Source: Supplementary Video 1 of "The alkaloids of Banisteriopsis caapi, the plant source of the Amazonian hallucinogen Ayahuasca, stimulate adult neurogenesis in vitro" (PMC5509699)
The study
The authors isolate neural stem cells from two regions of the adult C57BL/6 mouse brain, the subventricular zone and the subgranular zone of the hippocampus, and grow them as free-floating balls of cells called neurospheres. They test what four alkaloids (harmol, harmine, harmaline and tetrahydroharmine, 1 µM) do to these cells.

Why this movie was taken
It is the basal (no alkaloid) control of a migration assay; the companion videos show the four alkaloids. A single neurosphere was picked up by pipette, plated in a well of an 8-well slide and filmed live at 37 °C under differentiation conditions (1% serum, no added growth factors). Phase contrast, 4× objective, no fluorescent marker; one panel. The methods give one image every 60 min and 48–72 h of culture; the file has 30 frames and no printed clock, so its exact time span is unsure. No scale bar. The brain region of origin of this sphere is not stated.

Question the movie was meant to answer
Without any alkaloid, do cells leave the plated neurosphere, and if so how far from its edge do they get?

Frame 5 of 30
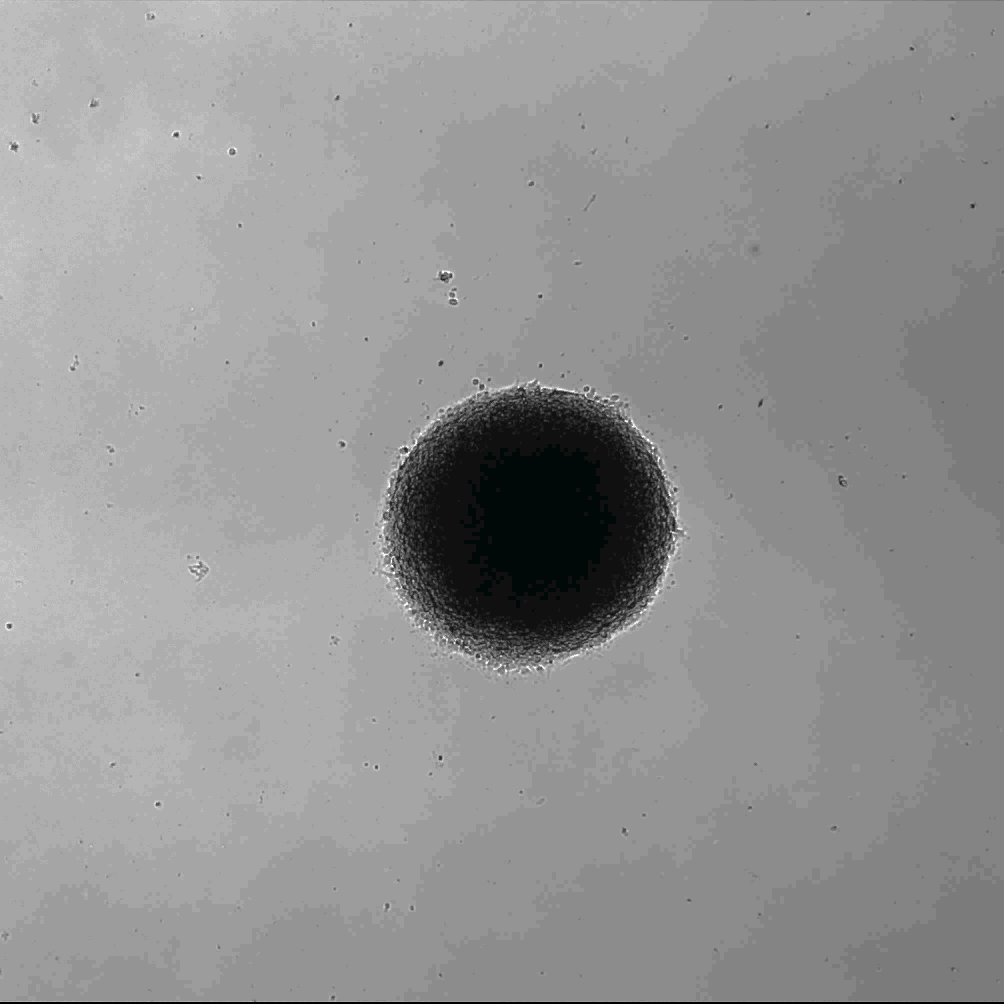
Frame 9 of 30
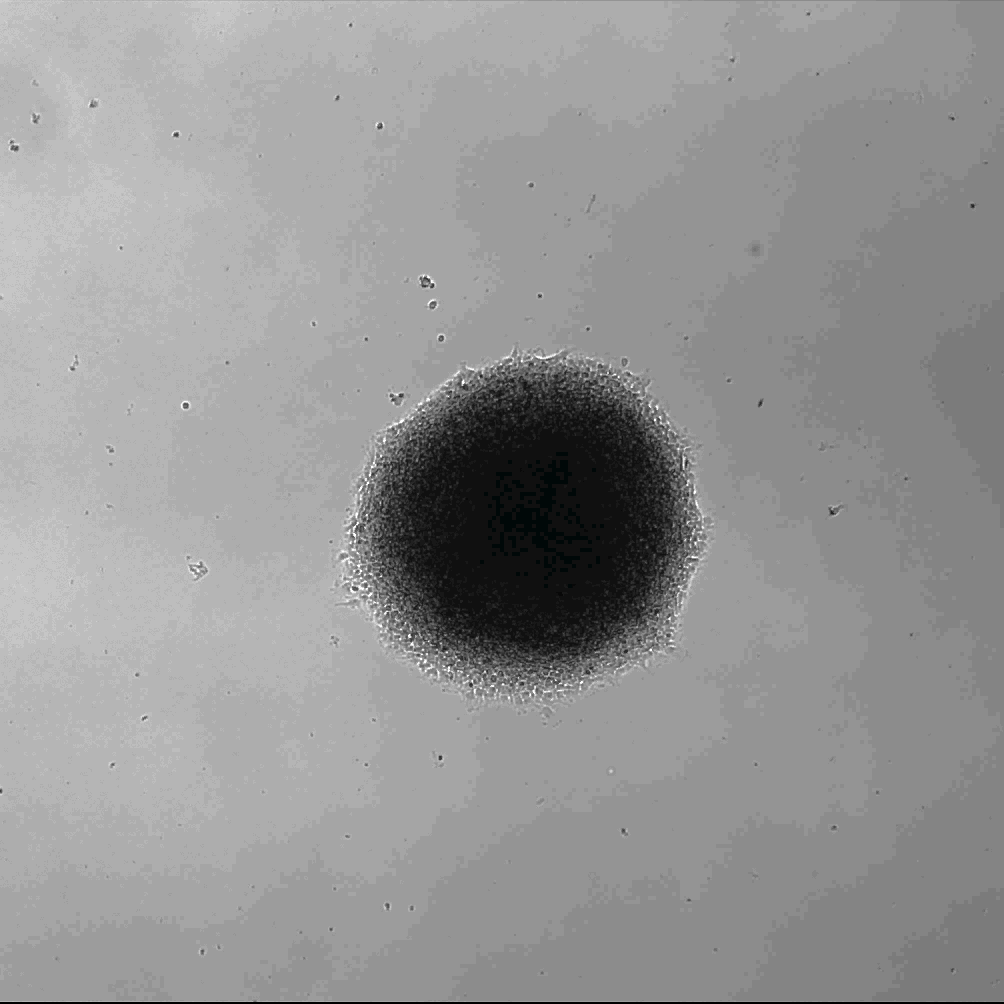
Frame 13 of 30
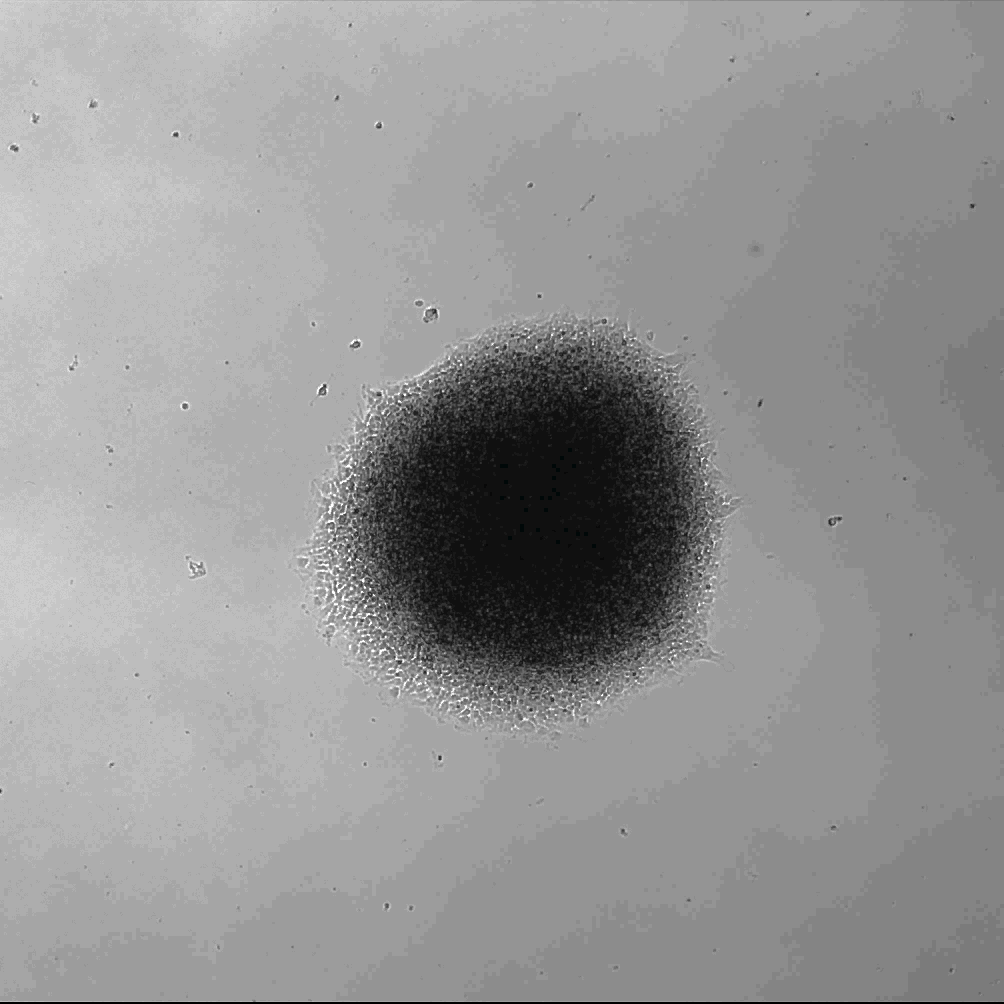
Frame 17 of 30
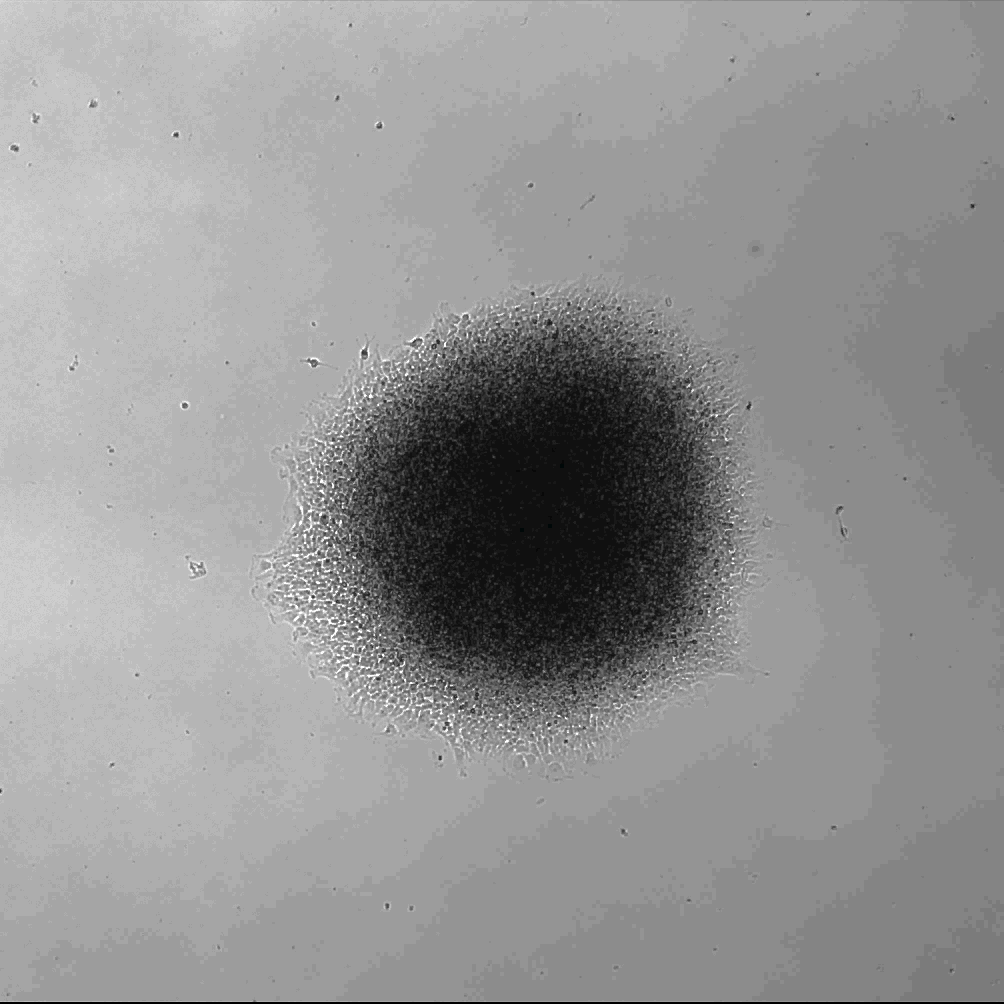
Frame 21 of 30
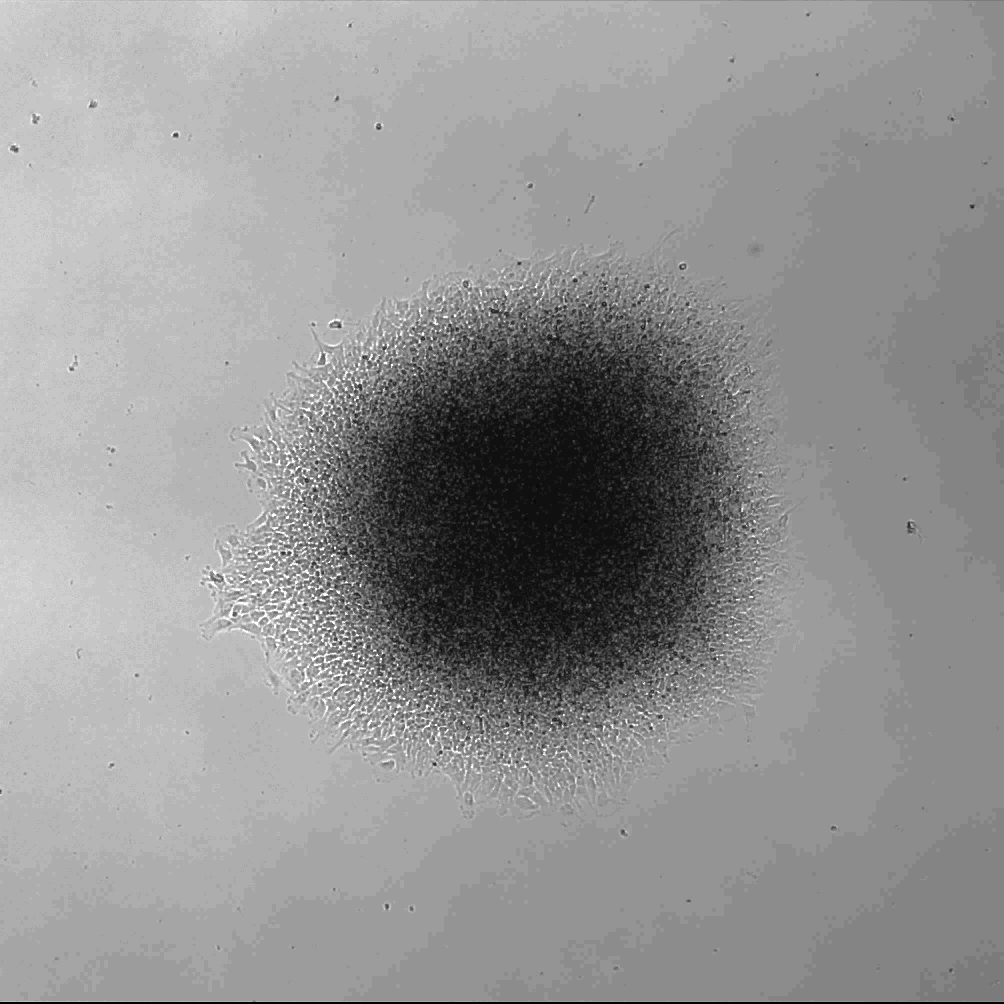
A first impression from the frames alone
A small clump of outside bodies comes together and travels toward the sphere before the rim reaches it. Seen: several separate bodies above the upper-left edge in frames 9-11 appear as a tighter clump in frame 12. The clump then shifts step by step toward the sphere in frames 12-16, by roughly a quarter of the starting sphere diameter, and sits at the rim by about frames 16-17. Most of this happens while bare floor still separates it from the rim. Floor specks farther out at the upper left stay put. The notes say only that the rim advanced onto the clump, so this inward travel is unexplained. Inference: the bodies may be living cells attracted to the sheet, or may be pulled in by processes or matrix strands too thin to see at 4×. Passive drift of loosely attached debris is the main alternative.

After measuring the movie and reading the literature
A loose cell clump crawls into the sphere
One small clump of loose bodies near a plated ball of brain stem cells moved straight inward and met the spreading cells, but its four moving neighbours together went out as much as in, so this fits chance wandering and attraction is not shown.

Untested first: no marker, inert beads or faster imaging exist here, so neither the identity of these bodies nor a cause of their movement can be established. The statistical test across all bodies came out against attraction.

What is seen is one clump, 1 of 5 mobile bodies followed around this sphere. It is already a group of several bodies in frame 1; the apparent gathering in frame 12 is a neighbour touching it and leaving by frame 13. For ten steps it stays 255-266 px from the sphere centre. From frame 11 to 16 all five steps are inward, 57 px in total. Up to contact at about frame 15 it moved 49 px in while the rim moved 31 px out on the same line. Fixed marks on the floor stayed within a pixel.

The other four do not do this. One beside the clump holds its distance, two move outward while the clump moves in (one later turns back and joins), and one on the right ends farther out. Over 66 steps the mean radial step is -0.37 +/- 1.36 px, no inward bias. Shuffled walks of the five bodies produce a run this long somewhere in 43-83% of sets. Against that, on the clump's own slower steps the run is unusual (p 0.0007 to 0.017; 0.0035 to 0.083 after multiplying by five).

At least some bodies are alive by their shape: one becomes bipolar, and the right-hand cluster extends processes to the end. Crawling without a common direction is therefore my best explanation, at about 65%.

Two rivals were checked in other movies. An inert fibre in the tetrahydroharmine movie stays within 2 px until the rim meets it at frame 12, then is pulled in: the sheet pulls at contact, and no strand to our clump is visible. In the harmine movie an inert-looking rod drifts tens of pixels far from the sheet, so passive drift is a live rival, though a common flow does not fit neighbours moving opposite ways. No cell clump repeats the run in 0 of 4 other movies, which have few such clumps.

The paper reports outward distance only. All five main figures were viewed and none shows the time-lapse; Supplementary Figure 1 was unavailable. Motile, fusing neurospheres are in print (PMC10557225). What remains is one real inward run, of low interest, with attraction not shown.

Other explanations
(a) Short-range attraction or guidance by the sheet, about 12%. For: A switches from no approach to five inward steps at a ~75 px gap; p values on its own steps above. Against: 1 of 5 bodies; no pooled bias; B beside it does not follow. 
(b) Pulling by processes or matrix too thin to see, about 10%. For: in the tetrahydroharmine movie an inert fibre is pulled in by the sheet. Against: that fibre stays within 2 px in frames 1-11 at three points and shifts only from frame 12, when the rim meets its end, so pulling is at contact; floor marks near A stay still; no strand is seen at A, though a sub-pixel one would be missed. 
(c) Passive drift of loosely attached material, about 13%. For: in the harmine movie an inert-looking rod drifts tens of pixels in frames 1-9, well away from the sheet, then stays put; it counts as 39 px net inward by my tracker. So drift of unattached bodies is real in this assay and I had underweighted it. Against: neighbours move in opposite directions in the same frames, bodies bear processes, and A moved five times the same way. 
(d) Stage drift: excluded by fixed marks and corner registration.

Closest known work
Nearest: PMC10557225 (opened, passages): enteric neurospheres imaged live are motile and can fuse, which it says is shared with CNS neurospheres; cells move in and out of ganglia. Same: motile neural clusters join larger ones. Differs: enteric, mainly sphere-sphere. 
PMC3367915 (opened): neural stem cells adhere irreversibly to cells and spheres at 4-6 um within seconds, by filopodia or membrane. Differs: brought together by optical trap, contact range. 
PMC3222678 (opened): plated neurons gather into clusters, possibly through mechanical coupling. Differs: neurons under geometric constraint. 
PMC10483614 (opened, abstract passage only): distant cancer clusters merge by directed migration, proposed via secreted factors. Differs: cancer cells in 3D. 
PMC2780296 (search result only): SVZ neuroblasts migrate in slices. 
Left as new: only one instance of a loose clump joining a spreading adult mouse neurosphere.

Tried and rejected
Automatic tracks in five movies: links swap near the rim (the track of A jumps to B at its end), tiny debris is included and bodies absorbed by the sheet drop out, so counts are descriptive only; A was re-tracked by size. First sheet mask took in nearby bodies; tightened; unreliable after about frame 19. The harmine inward candidate was rejected as a cell: it is a rod. Two harmine outward tracks (-67, -83 px) lie among several spheres and may be link swaps. Harmine fragments spread in place and are reached by neighbouring sheets, with no clean inward run.

